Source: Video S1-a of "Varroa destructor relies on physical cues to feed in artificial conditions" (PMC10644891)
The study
The authors test which cues the eyeless honey bee parasite Varroa destructor uses to find food in artificial conditions, with feeding chambers and small arenas without bees.

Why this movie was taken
To document the behaviour of adult females, collected from capped bee brood, under a stereomicroscope. It opens with a title card. The arena (13 × 7 mm, 2 mm high) is Plexiglas covered with stretched Parafilm, with Parafilm walls (white at the edges) and a glass slide on top. Two zones about 4 mm wide, 2 mm apart, hold the same blue-dyed saline (PBS): a flat membrane-covered well (the disc, apparently left) and a raised Parafilm bubble (apparently right). Blue is food dye, not a reporter. The mite is the brown oval body. Behavioural recordings lasted 10 min; the timing of this clip and a scale bar are not given. 'Piou et al. 2023' is a credit.

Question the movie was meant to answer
What does the female do with her body and legs, where in the arena, and does she move around or stay in place?

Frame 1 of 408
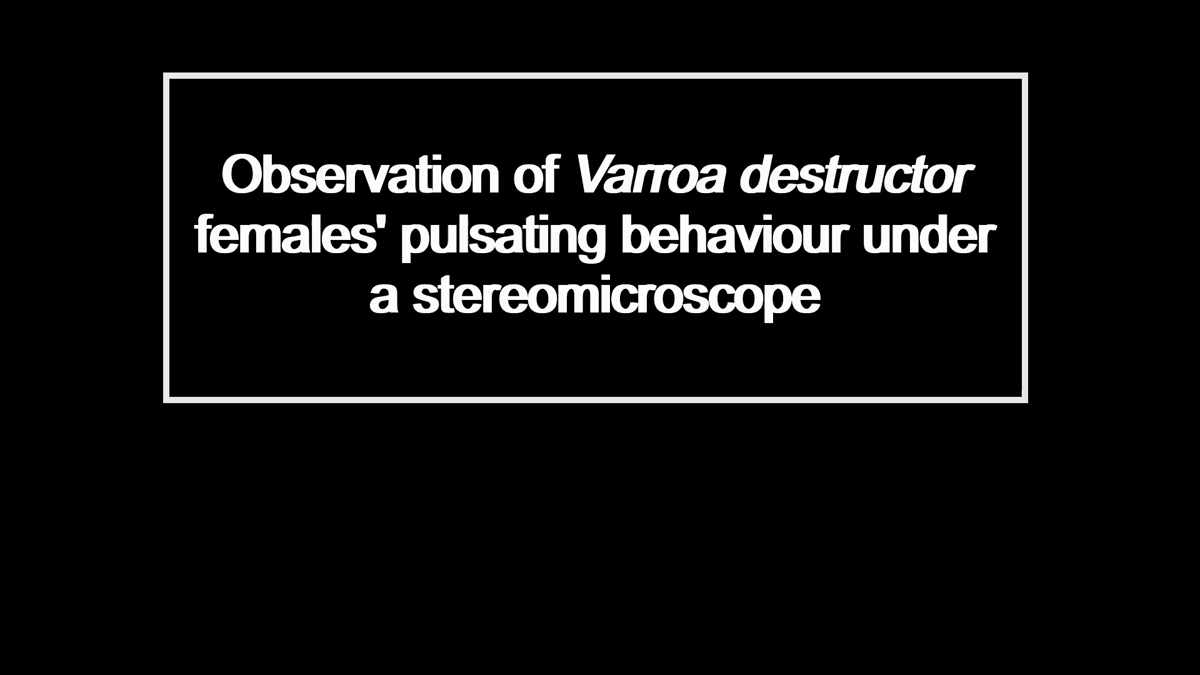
The animal under study is an adult female *Varroa destructor*, an eyeless mite that must find a feeding place on a honey bee by touch and chemistry. From other work, her flattened body lies under a hard dorsal shield. She walks mainly on the rear three pairs of legs, gripping with soft pads at their tips, while the forelegs are often raised like antennae and carry a sensory pit organ. The pedipalps taste and feel at the mouth, the chelicerae cut the host's cuticle, and a muscular pharynx draws in fluid and softened tissue, including haemolymph and fat body.

These females come from capped brood, where they would normally feed on a developing bee. The arena removes the bee and offers the same dyed saline behind a flat membrane or within a raised bubble, so a preference for one would point to shape or mechanical cues rather than fluid composition.

No mite is visible yet: the frame is a title card announcing "pulsating behaviour", so her state is unknown. The term suggests rhythmic body movement, but whether it accompanies probing, piercing, sucking or something else remains open. The useful evidence will be whether her body moves while her feet stay planted, and on which zone.

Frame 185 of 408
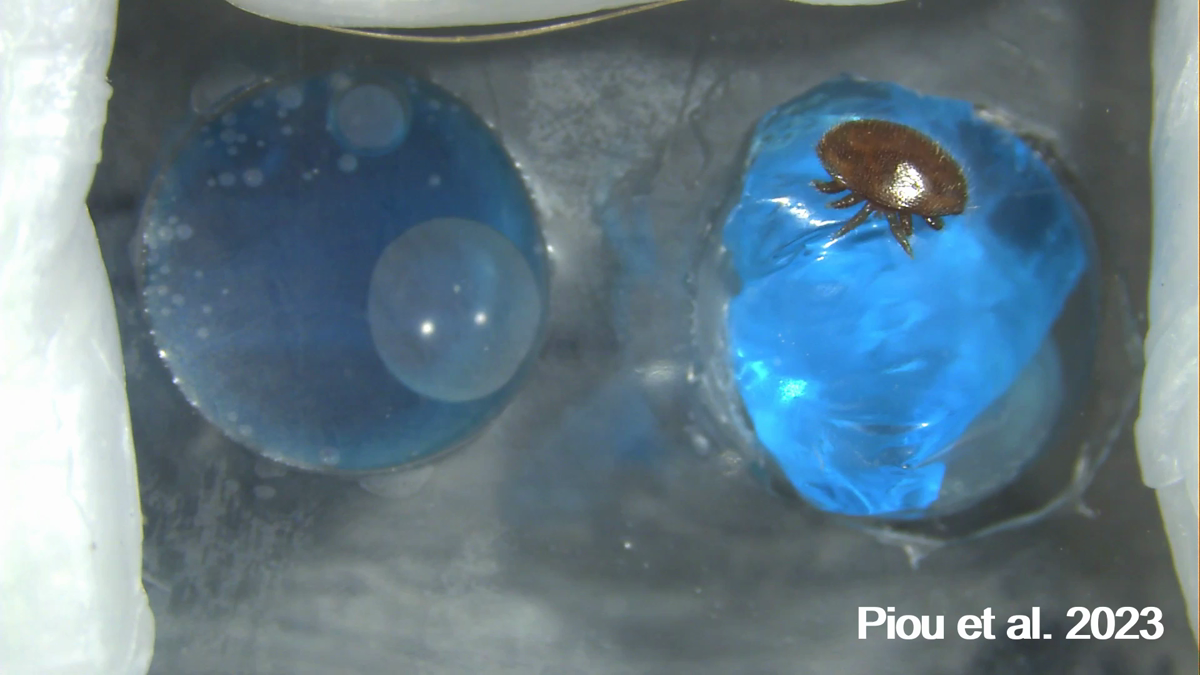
The female is now on the raised bubble, standing on the membrane near its margin, and the flat well is empty of mites. This first view of her shows where she is but not how she got there, so one position can't establish a preference. *Varroa* females are known to be wider than long, so the long axis of her oval shield is probably her width. The legs fanning out from one broad edge then mark her front, facing across the bubble.

The two longest, most pointed legs lie on either side of her midline and are probably her forelegs. *Varroa* is reported to lift these like antennae and walk on the other six legs (PMC10290145), so they may be feeling the film more than holding it. The shorter legs beside them, ending in foot pads, would do most of the gripping. From other work, such a grip could let her press her mouthparts against a surface, and a curved, yielding membrane might feel more like a bee's body than a flat one does. The shield hides her chelicerae, so pausing, exploring and attempted piercing all remain possible. Pulsation can't be judged yet; the coming frames must show whether her body moves over planted feet.

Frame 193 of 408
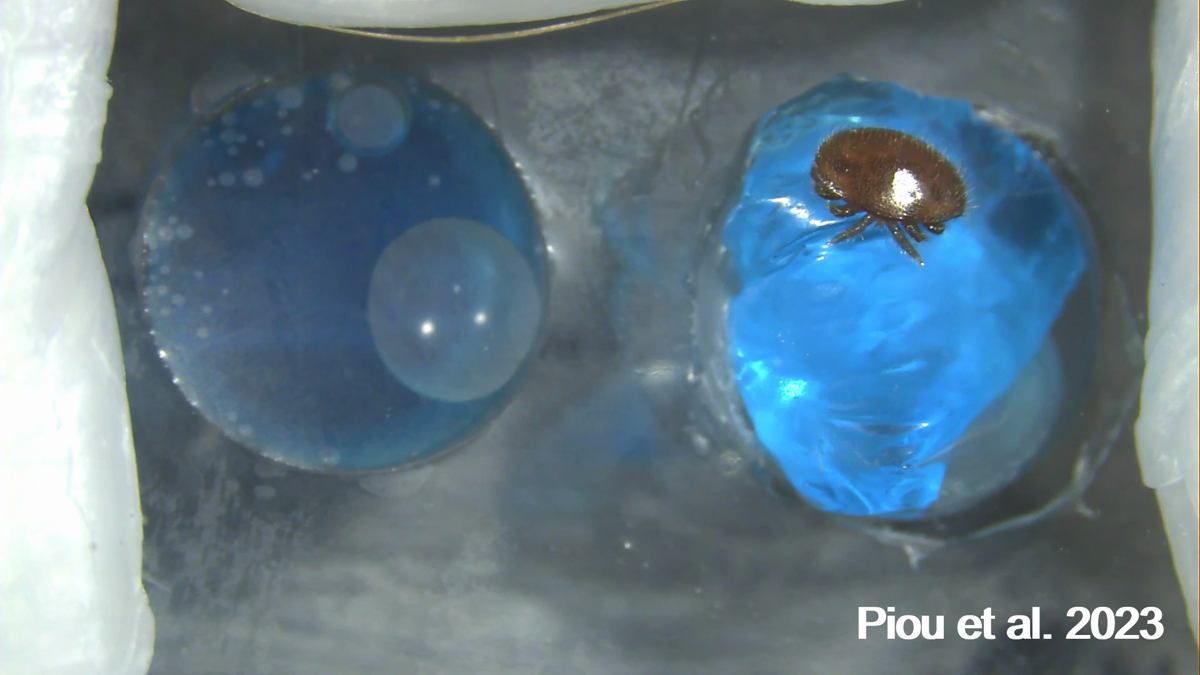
The female is inching forward and resetting her legs, a small adjustment rather than a clear pulse. Her body moves little at first, then the shield advances toward its leg-bearing edge by about 5% of its width. That direction supports the earlier reading of this edge as her front. The shorter walking legs on her right side draw in until the shield partly covers them, so at least some of her grips are being moved. The tips of her two probable forelegs shift slightly outward over the film. She doesn't slide back within this interval, so no rhythm is established.

The light reflected from the folds beside her changes in step with the advance, so her shifting weight or pull probably flexes the film. Such a short advance would bring her mouthparts over a new patch of membrane while she keeps her hold on the bubble. It could be tactile or chemical probing, the bracing that precedes biting, or simply the start of a walk. No feeding can be inferred, as her chelicerae remain hidden. Repeated forward-and-back strokes over steady feet would mark pulsation; continued stepping would favour walking.

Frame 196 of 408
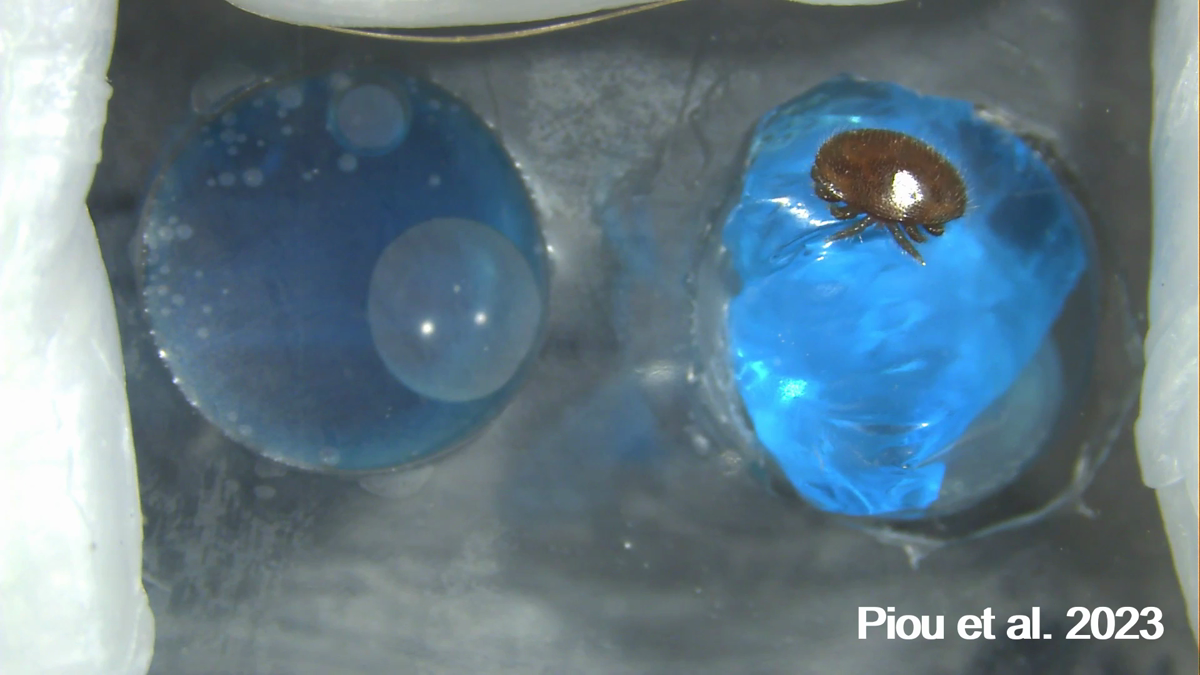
The female eases to a stop and holds her stance on the raised bubble. Her shield still creeps forward, but by ever smaller amounts, adding about 1% of its width before it halts. The tips of her probable forelegs stay over the same points of the film. She neither visibly steps nor slides back, so the earlier advance looks more like a posture adjustment than the start of a walk, at least over this short interval.

A fading creep suggests the legs finish loading onto new footholds, or the film settling under her. A steady grip would give her a stable base for pressing or probing with her mouthparts, but simple rest would look the same from above. Her body isn't yet rocking over her feet.

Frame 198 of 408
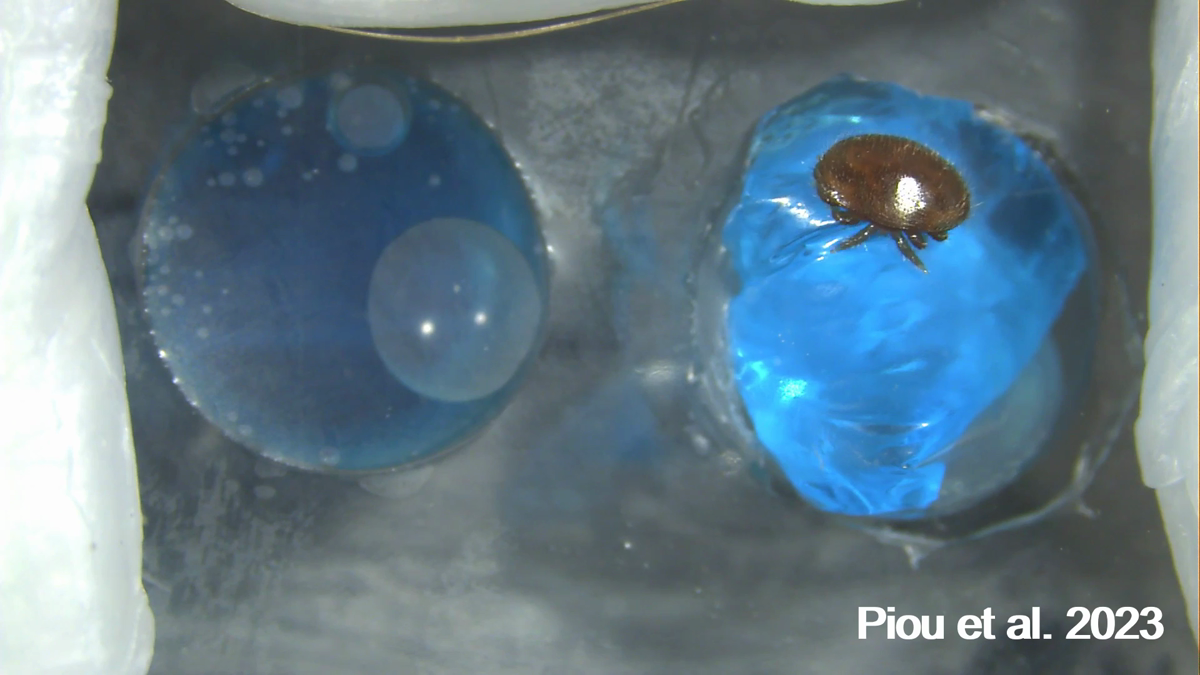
The female suddenly lurches forward on the bubble, so the stillness just before was a pause rather than a settled stance. Her shield starts slowly, then makes most of the move within a single frame, advancing by about 4% of its width and shifting a little toward her left. The tips of both probable forelegs go forward with it. Her whole front end is therefore carried along together, probably by extension of the shorter walking legs, whose feet are largely covered.

Reflections from the film beside her change at the same moment while the bubble keeps its place, so the push probably flexes the membrane. The shield's glare also breaks up slightly, perhaps because her body tilts as her weight shifts.

A slow creep, a pause and then a lurch fit stop-and-go exploration of the membrane, with forelegs and mouthparts meeting new film at each move. They make my suggestion of a single posture adjustment less secure. She hasn't moved back, so pulsation is still not shown, and nothing here establishes piercing or feeding.

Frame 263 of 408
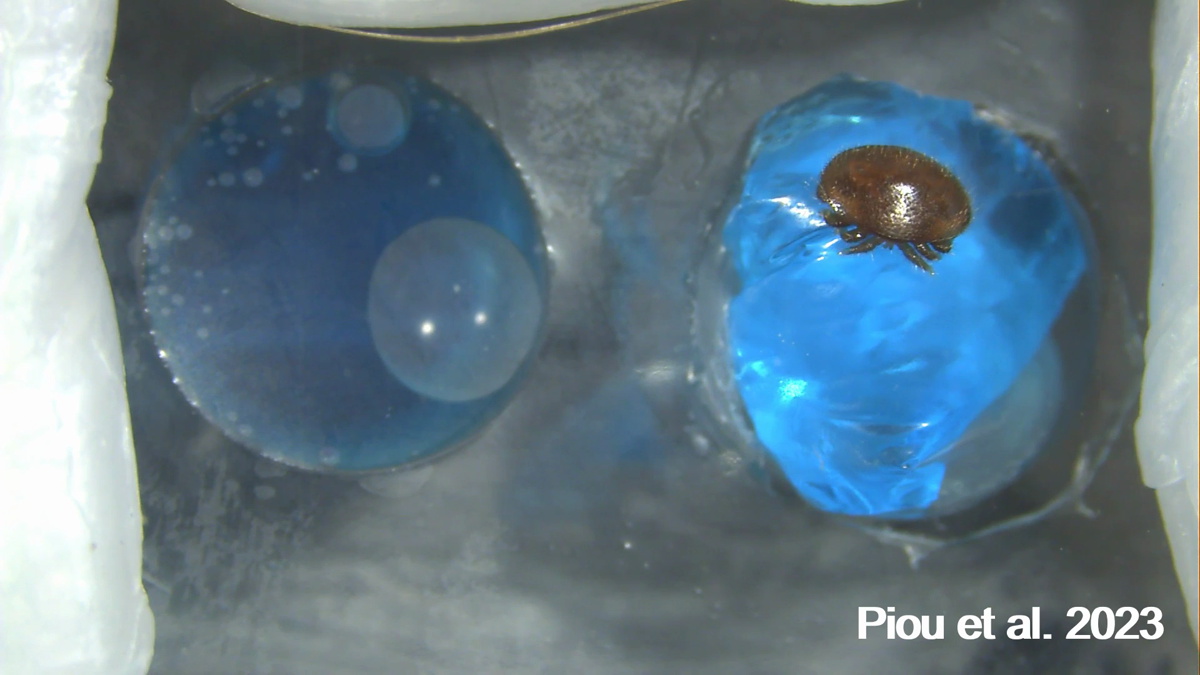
The female finishes a stop-and-go approach and settles at one site on the bubble. After the last view she keeps advancing in short bursts separated by pauses, adding about 8% of her body width by frame 221, then slips back by about 1%. Early in this advance the walking legs on her right side swing out and take new positions. In a quick jerk at 215–216 her shield moves forward and the glare spreads across it, probably as her body pitches. Her left foreleg tip ends almost where it began, so her body has closed up on it and her legs now bunch under her front edge.

A small forked structure now shows between the forelegs, probably the tips of her palps, so the taste and touch organs beside her mouth are right at this patch of film. From about 222 her shield holds almost still for some 40 frames. Reflections from the film, which had changed with each advance, become steady too. Holding one site after a stepwise approach would suit probing or pressing with the mouthparts, but rest remains possible. Neither piercing nor fluid uptake is shown.

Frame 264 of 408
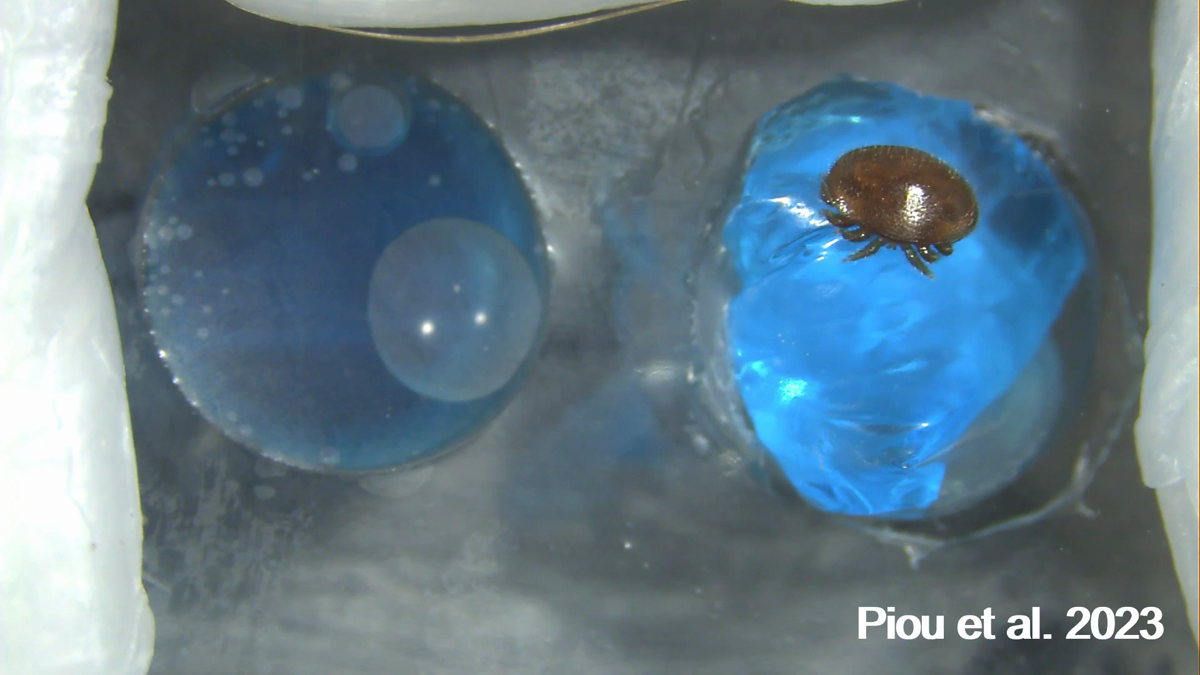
The female suddenly sways sideways on the bubble, the largest sideways jerk so far and the first movement after a long hold. Within one frame her shield shifts by nearly 4% of its width toward her left (taking the leg-bearing edge as front), with less than 1% forward advance. The membrane landmarks stay fixed, so her legs probably flex over their footholds while her body is carried across, rather than walking her away. The glare travels farther across the shield than the shield itself moves, which suggests she also rolled slightly.

Her two forelegs behave differently: the left one barely moves at its tip, while the right one swings forward and toward the midline. The probable palps shift slightly with the body. This loosens the tucked stance I described earlier.

Such a jerk could work her mouthparts against the film from a new angle, or simply redistribute her weight. A single stroke with no return isn't yet pulsation, and feeding remains unshown.

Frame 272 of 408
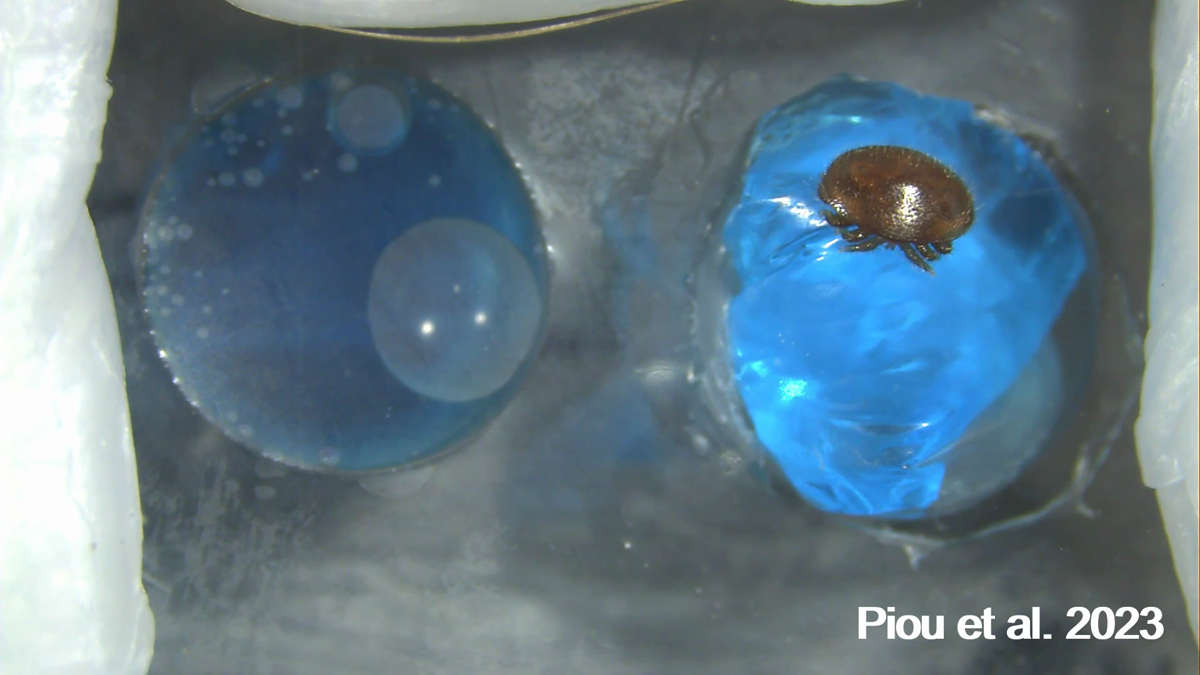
The female swings back toward her right, reversing much of the leftward jerk and giving the first clear out-and-back stroke on the bubble. Her shield recovers about 60% of the sideways shift, mostly in the first three or four frames, then holds nearly still a little to the left of where it started. The outward move took a single frame step and the return fades away gradually. That asymmetry suggests a quick contraction followed by relaxation of her legs and the stretched film, rather than two equal steps.

Her right foreleg, which had swung forward, is drawn back early on, restoring part of the tucked stance. Her left foreleg tip stays close to the same point of the film. The feet of her walking legs are largely covered, so where she pivots can't be seen, but she doesn't leave the site.

This is the best support so far for a pulse: a fast stroke and a slower recovery in place. One stroke and a pause don't establish a rhythm. It could work her mouthparts against the membrane or simply rebalance her; piercing and feeding remain unshown.

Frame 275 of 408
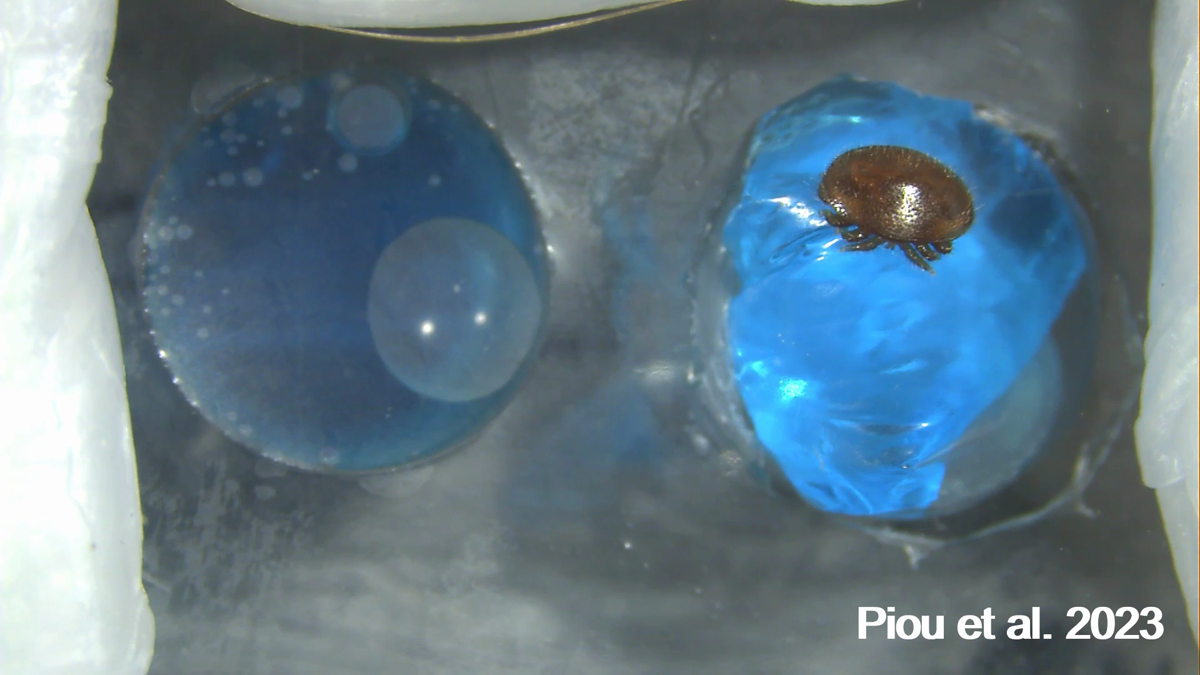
The female holds still on the bubble after her return sway, in the same tucked stance and with her legs in the same places. Across these four frames her shield doesn't move measurably and her exposed legs show no new swing or step. She doesn't start a second stroke.

The out-and-back sway is therefore followed by a rest, not by an immediate repeat. If she is pulsating, the strokes must come singly or in separated bouts, or be too small to see from above. A rebalancing move would also be followed by rest, and so would one thrust of the mouthparts against the film, so the pause doesn't choose between them. What the interval does support is that she stays at one site: she neither walks on nor turns toward the flat well, which remains empty of mites.

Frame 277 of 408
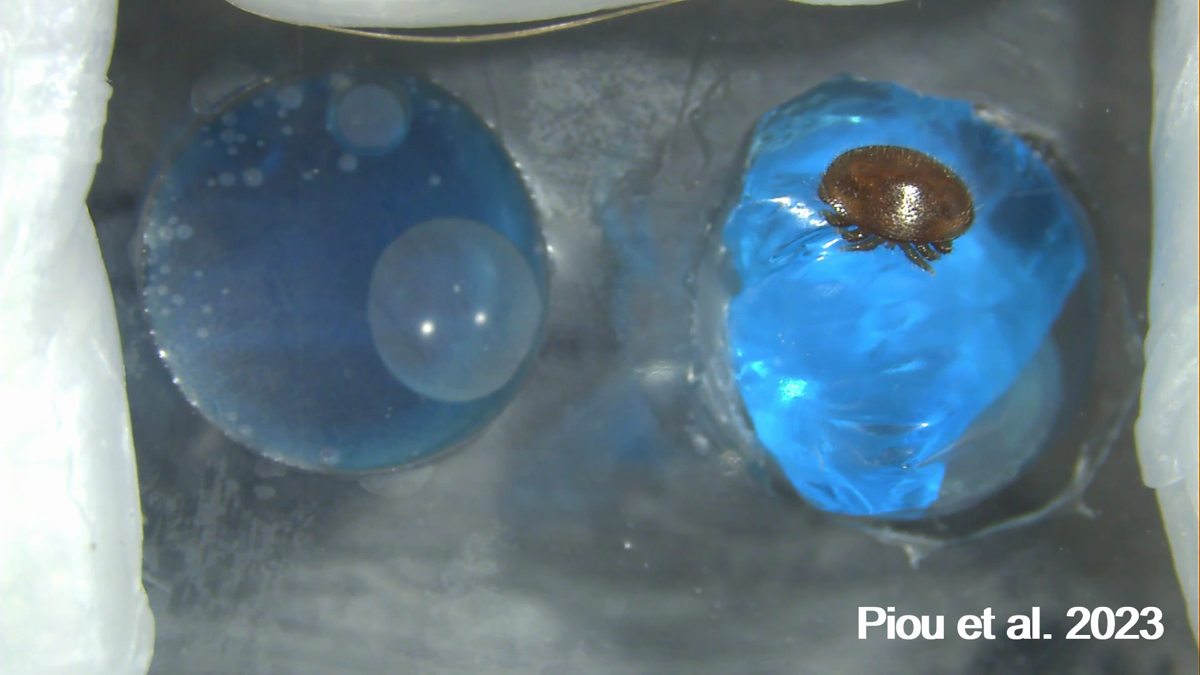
The female stays at rest on the bubble, with the pause after her return sway simply running on. Over these three frames her shield keeps its position and tilt, and the exposed legs stay bunched under her front edge on the same footholds, with any shift at their tips too small to separate from frame-to-frame variation. The flat well remains empty of mites.

The continued hold supports her staying at one site, but adds no second stroke, so a rhythm is still not shown. Holding a posture on a curved film probably takes little more than the grip of her foot pads, so stillness alone can't distinguish rest from mouthparts held against the membrane. Pharyngeal pumping, if it occurred, would be hidden beneath the shield and need not move it.

